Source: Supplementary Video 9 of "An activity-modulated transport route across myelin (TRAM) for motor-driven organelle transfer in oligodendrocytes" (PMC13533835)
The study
The authors ask whether organelles move within the cytoplasm-filled spaces of mouse myelin sheaths, whether microtubules and neuronal electrical activity matter for this, and what it means for axons. Fluorescent peroxisomes serve as the example organelle.

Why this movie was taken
It belongs to the neuron-free comparison. Glial cells from the spinal cord of 2- to 5-day-old reporter mice were grown, almost without neurons, on 4 µm poly-L-lactic acid fibers that act as artificial axons. Red is tdTomato, which fills the oligodendrocyte; green is mEos2-PTS1, which labels oligodendrocyte peroxisomes (overlap looks yellow). Single panel. An Extended Data legend describes what seems to be this cell (its movie number differs) as a soma connected by processes to two parallel sheaths. Live spinning-disc confocal imaging, one frame every 10 s; the printed clock (min:s) runs from 00:00 to 05:30. No scale bar; the file does not say whether a drug was added.

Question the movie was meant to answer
In an oligodendrocyte on inert fibers, without neurons, where are the peroxisomes, and do any change position over about five minutes?

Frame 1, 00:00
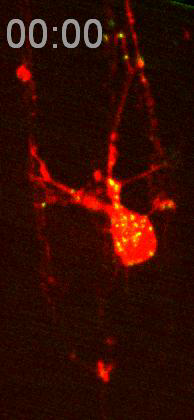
This oligodendrocyte has extended branching processes from its soma to two roughly parallel tracks, presumably its sheaths along the inert fibers. Cytoplasmic tdTomato outlines the cell: it fills the soma and thick processes but is faint and beaded along the tracks, as expected if cytoplasm there is confined to narrow channels and small swellings.

Peroxisomes, marked by mEos2 imported through its PTS1 signal, break down very-long-chain fatty acids, help make plasmalogens for myelin and handle peroxides. In other cells, they mostly jiggle in place, with occasional longer runs driven by kinesin or dynein along microtubules. Reaching a sheath would require passage through the slender processes. With almost no neurons present, any displacement here would show that the glial cell can move peroxisomes without axonal firing or contact.

At the start, most peroxisomes crowd the soma, leaving one side sparse, probably where the nucleus sits. Several line up in the neck of the ascending process, a few occupy the process toward the opposite fiber, and isolated ones lie far out near the upper branch point and along the tracks. Peroxisomes have therefore already reached distal cytoplasm, but a single frame cannot tell whether they are travelling or parked.

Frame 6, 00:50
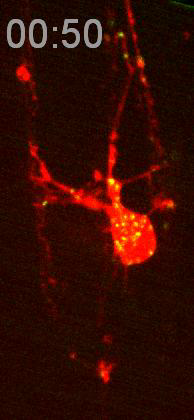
Most peroxisomes stay parked, but at least one appears to make a run. The swollen end of the short side process next to the soma holds two resolved mEos2-PTS1 signals until 00:10. By 00:20 one of them is gone and a faint spot has appeared just outside the swelling. It is farther along by 00:30 and then only creeps outward through 00:50. The simplest reading is that a peroxisome left the cluster, travelled roughly half a soma width along a very thin strand of cytoplasm beside the soma, and slowed. Drift into focus is possible, but the matching loss from the cluster and the successive positions argue against it.

A fast directed step followed by slow creep resembles motor-driven transport on microtubules more than diffusion, though this movie shows neither motors nor tracks. With almost no neurons present, the oligodendrocyte probably powers such a move itself.

By contrast, the peroxisomes near the upper branch point and on the opposite track hold position, and those in the soma only shuffle locally, as expected for tethered or crowded organelles.

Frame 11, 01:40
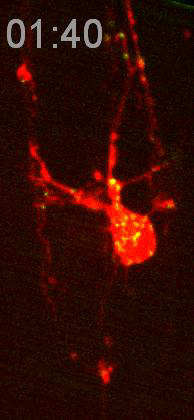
A peroxisome signal on the opposite track, stationary until now, separates into two. The mEos2-PTS1 spot stays single through 01:10 and is two just-resolved spots at 01:20. One remains near the original site while the other moves along the track toward the main process from the soma, ending about a third of a soma width away by 01:40. Two peroxisomes may have been parked too close to resolve, with one then pulled away, probably by a motor; fission of one elongated peroxisome is also possible. Either way, a long pause does not mean permanent anchoring, even without a firing axon.

The peroxisome that left the short side process goes farther out. By 01:00 it has advanced along the thin strand to nearly two-thirds of a soma width from its cluster, and it stays near there through 01:40. It is dim at this far end, probably because the strand dips out of focus.

Another peroxisome becomes visible at the edge of the upper swelling on that opposite track from 01:10 and stays there; it may have arrived or come into focus. Peroxisomes near the upper branch point remain parked, and those in the soma only rearrange locally.

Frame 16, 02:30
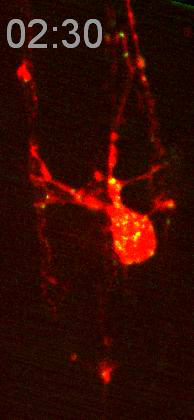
The oligodendrocyte now brings a peroxisome back the way it came. The one far out on the thin strand beside the soma becomes clearer at 01:50 and returns toward the short side process step by step, covering about a quarter of a soma width by 02:30. The swelling it came from stays in place meanwhile, so the whole process is not simply moving. Reversal on the same path would fit exchange between opposing motors such as kinesin and dynein, which in other cells both drive peroxisomes along microtubules. A faint tdTomato brightening sometimes travels with the spot, so movement of a small swelling of cytoplasm, or of the strand itself, remains possible.

On the opposite track, the separated pair stays resolved, and the mover slips back only slightly. Its first step was therefore short and ended in a pause, whether from tethering, narrow cytoplasm or inactive motors, which this movie cannot distinguish.

Peroxisomes near the upper branch point and at the edge of the upper swelling stay put, while those in the soma rearrange only locally.

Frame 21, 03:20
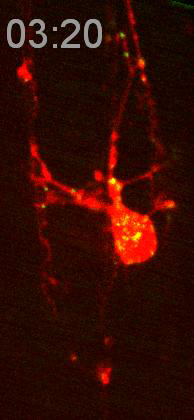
The oligodendrocyte moves two distal peroxisomes at once, on separate processes. Of the pair on the opposite track, the peroxisome nearer the main process barely moves until 02:40, then advances toward that process by just over a fifth of a soma width by 03:00 and stops through 03:20. Its partner hardly moves, so drift of the cell or track cannot explain the widening gap. A second step in the same direction after a pause of about a minute fits intermittent motor pulling, probably along a microtubule, better than random jiggling, although two steps are weak proof. It also shows that the earlier stop was a reversible pause.

The peroxisome on the thin strand completes its return: by 02:50 it lies just outside the side process, about half a soma width nearer than at 01:40, without clearly rejoining the cluster. It then edges outward again by 03:20. Such back-and-forth movement suggests that it is not committed to delivery in one direction.

Peroxisomes near the upper branch point stay parked, and those in the soma rearrange only locally.

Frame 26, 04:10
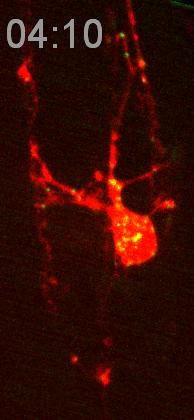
The oligodendrocyte returns to a quieter phase: none of its distal peroxisomes makes another clear run. On the opposite track, the peroxisome that had stepped toward the main process holds almost still from 03:30, with at most a slight shift by 04:10, and its partner stays put. The second step therefore ended in a pause of about a minute, like the first. This stop-and-go pattern would fit brief motor engagement alternating with tethering or confinement in narrow cytoplasm, though the movie cannot tell these apart.

The peroxisome on the thin strand hovers just outside the short side process, wandering by about a tenth of a soma width. Inside that swelling the remaining signal begins to resolve into two, so neighbouring peroxisomes there probably shift apart slightly.

Peroxisomes near the upper branch point and at the edge of the upper swelling keep their places, which supports stable parking. In the soma a central cluster has brightened while several peroxisomes around it look dimmer; local gathering could do this, but so could a small change of focus. No export from the soma into a process is clear.

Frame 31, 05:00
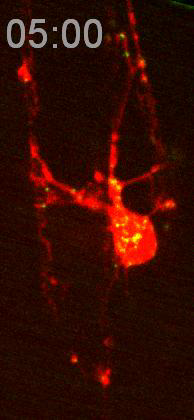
The oligodendrocyte again shifts the peroxisome on the thin strand outward, while its other distal peroxisomes stay parked. That peroxisome is farther from the short side process at 04:20 than at 04:10 and creeps on, covering about a fifth of a soma width by 05:00. This second outward excursion is slower than the first. Slow, reversible progress would fit brief motor engagement with frequent detachment, or slow movement of the strand carrying it. The cluster left in the side process now shows two separate signals.

On the opposite track, the peroxisome that stepped twice toward the main process keeps nearly the same distance from its partner. Its pause since 03:00 has now reached about two minutes, longer than the one between its steps, so the two steps set no regular rhythm. Loss of motor engagement, a new tether or a narrowing of the cytoplasm could all hold it there.

Peroxisomes near the upper branch point and at the edge of the upper swelling also hold position, while the crowded soma population only reshuffles locally. The neuron-poor setting therefore shows movement of a few peroxisomes among mostly stationary ones, but without a culture containing axons it cannot show whether axons would change that balance.

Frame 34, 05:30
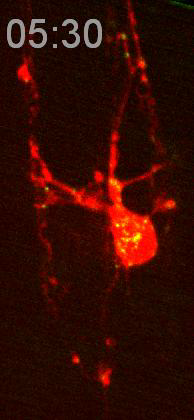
The oligodendrocyte ends the recording quietly, with no fast peroxisome run. On the opposite track, the peroxisome that stepped twice toward the main process keeps its distance from its partner, so its pause has now lasted about two and a half minutes. The one on the thin strand creeps slightly farther from the short side process, still short of its far point near 01:30. The peroxisomes near the upper branch point and at the edge of the upper swelling also hold position, and the soma cluster changes only locally.

Over five and a half minutes, this cell therefore kept most peroxisomes in its soma and a few far out, nearly all parked. Two clearly changed place: one took two short steps in the same direction along the opposite track, and one went out along a thin strand, came back about half a soma width and went out again. Both one-way and reversing displacement are thus possible with almost no neurons present, probably by intermittent motor pulling, but one cell cannot give a reliable frequency. Without labelled microtubules or a known drug condition, the cause of the reversals and long pauses remains open.

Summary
An oligodendrocyte keeps most peroxisomes in its soma, yet some must reach distant sheaths through slender processes. In other cells, kinesin and dynein move peroxisomes along microtubules, and only a small minority are running at any time (PMC5888202). Here, at 00:00, mEos2-PTS1 marks a crowded soma, several peroxisomes in the process necks and a few near branch points and along the tracks that are presumably sheaths.

Two peroxisomes clearly move. By 00:20 one leaves the cluster in the short side process along a thin strand, reaching nearly two-thirds of a soma width away by 01:00. It returns to just outside the side process by 02:50, hovers, then creeps outward again to 05:30. On the opposite track one signal is two by 01:20, and one of them shifts toward the main process from the soma. It pauses, steps again the same way between 02:40 and 03:00, then stays nearly still to 05:30. Its partner hardly moves, so drift cannot explain the separation. Other distal peroxisomes stay parked and those in the soma reshuffle locally. Intermittent motor pulling is probable, but neither motors nor microtubules were labelled.

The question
The movie answers this for one cell. Peroxisomes sit mainly in the soma, with fewer in processes and along the tracks (00:00). At least two change position: on the opposite track, one spot at 00:00 is two by 01:40, and they lie farther apart by 03:20; beside the soma, the spot on the thin strand is far out at 01:00, close to the side process at 02:50 and far out again at 05:30. Its dimness at the far end is probably loss of focus, but its positions form one continuous path. Most peroxisomes stay put.

Displacement is therefore possible on inert fibers almost without neurons. One cell, in one focal plane at 10 s intervals, cannot give a frequency, identify the motor, show whether axons change motility or confirm that either mover lies inside compacted myelin's cytoplasmic channels.

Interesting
First, one mEos2-PTS1 signal became two, each dimmer than the original. This could be separation of neighbouring peroxisomes or fission of one; I favour separation, with low confidence. Faster super-resolution imaging with a membrane marker, with and without DRP1 inhibition, would distinguish them.

Second, one peroxisome reverses on a thin strand while others stay parked at the upper branch point and upper swelling. Reversal could come from opposing motors or from movement of the strand or of a small swelling within it; parking could come from tethers, narrow exits or microtubule ends. The movements are clear, their causes are not. Tracking against labelled microtubules and ER in many cells, with motor inhibition, would test this.

Third, a tdTomato-filled structure far below the soma stays forked, but its longer arm shortens by 02:30 and its bright area keeps shrinking, while a small spot beside it brightens steadily to 05:30. This could be actin-driven remodelling or cytoplasm filling a swelling. I am moderately sure of the shape change, but focus could explain part of the brightening and the link to this cell is unproven. Volumetric imaging with an actin reporter and membrane label would help.

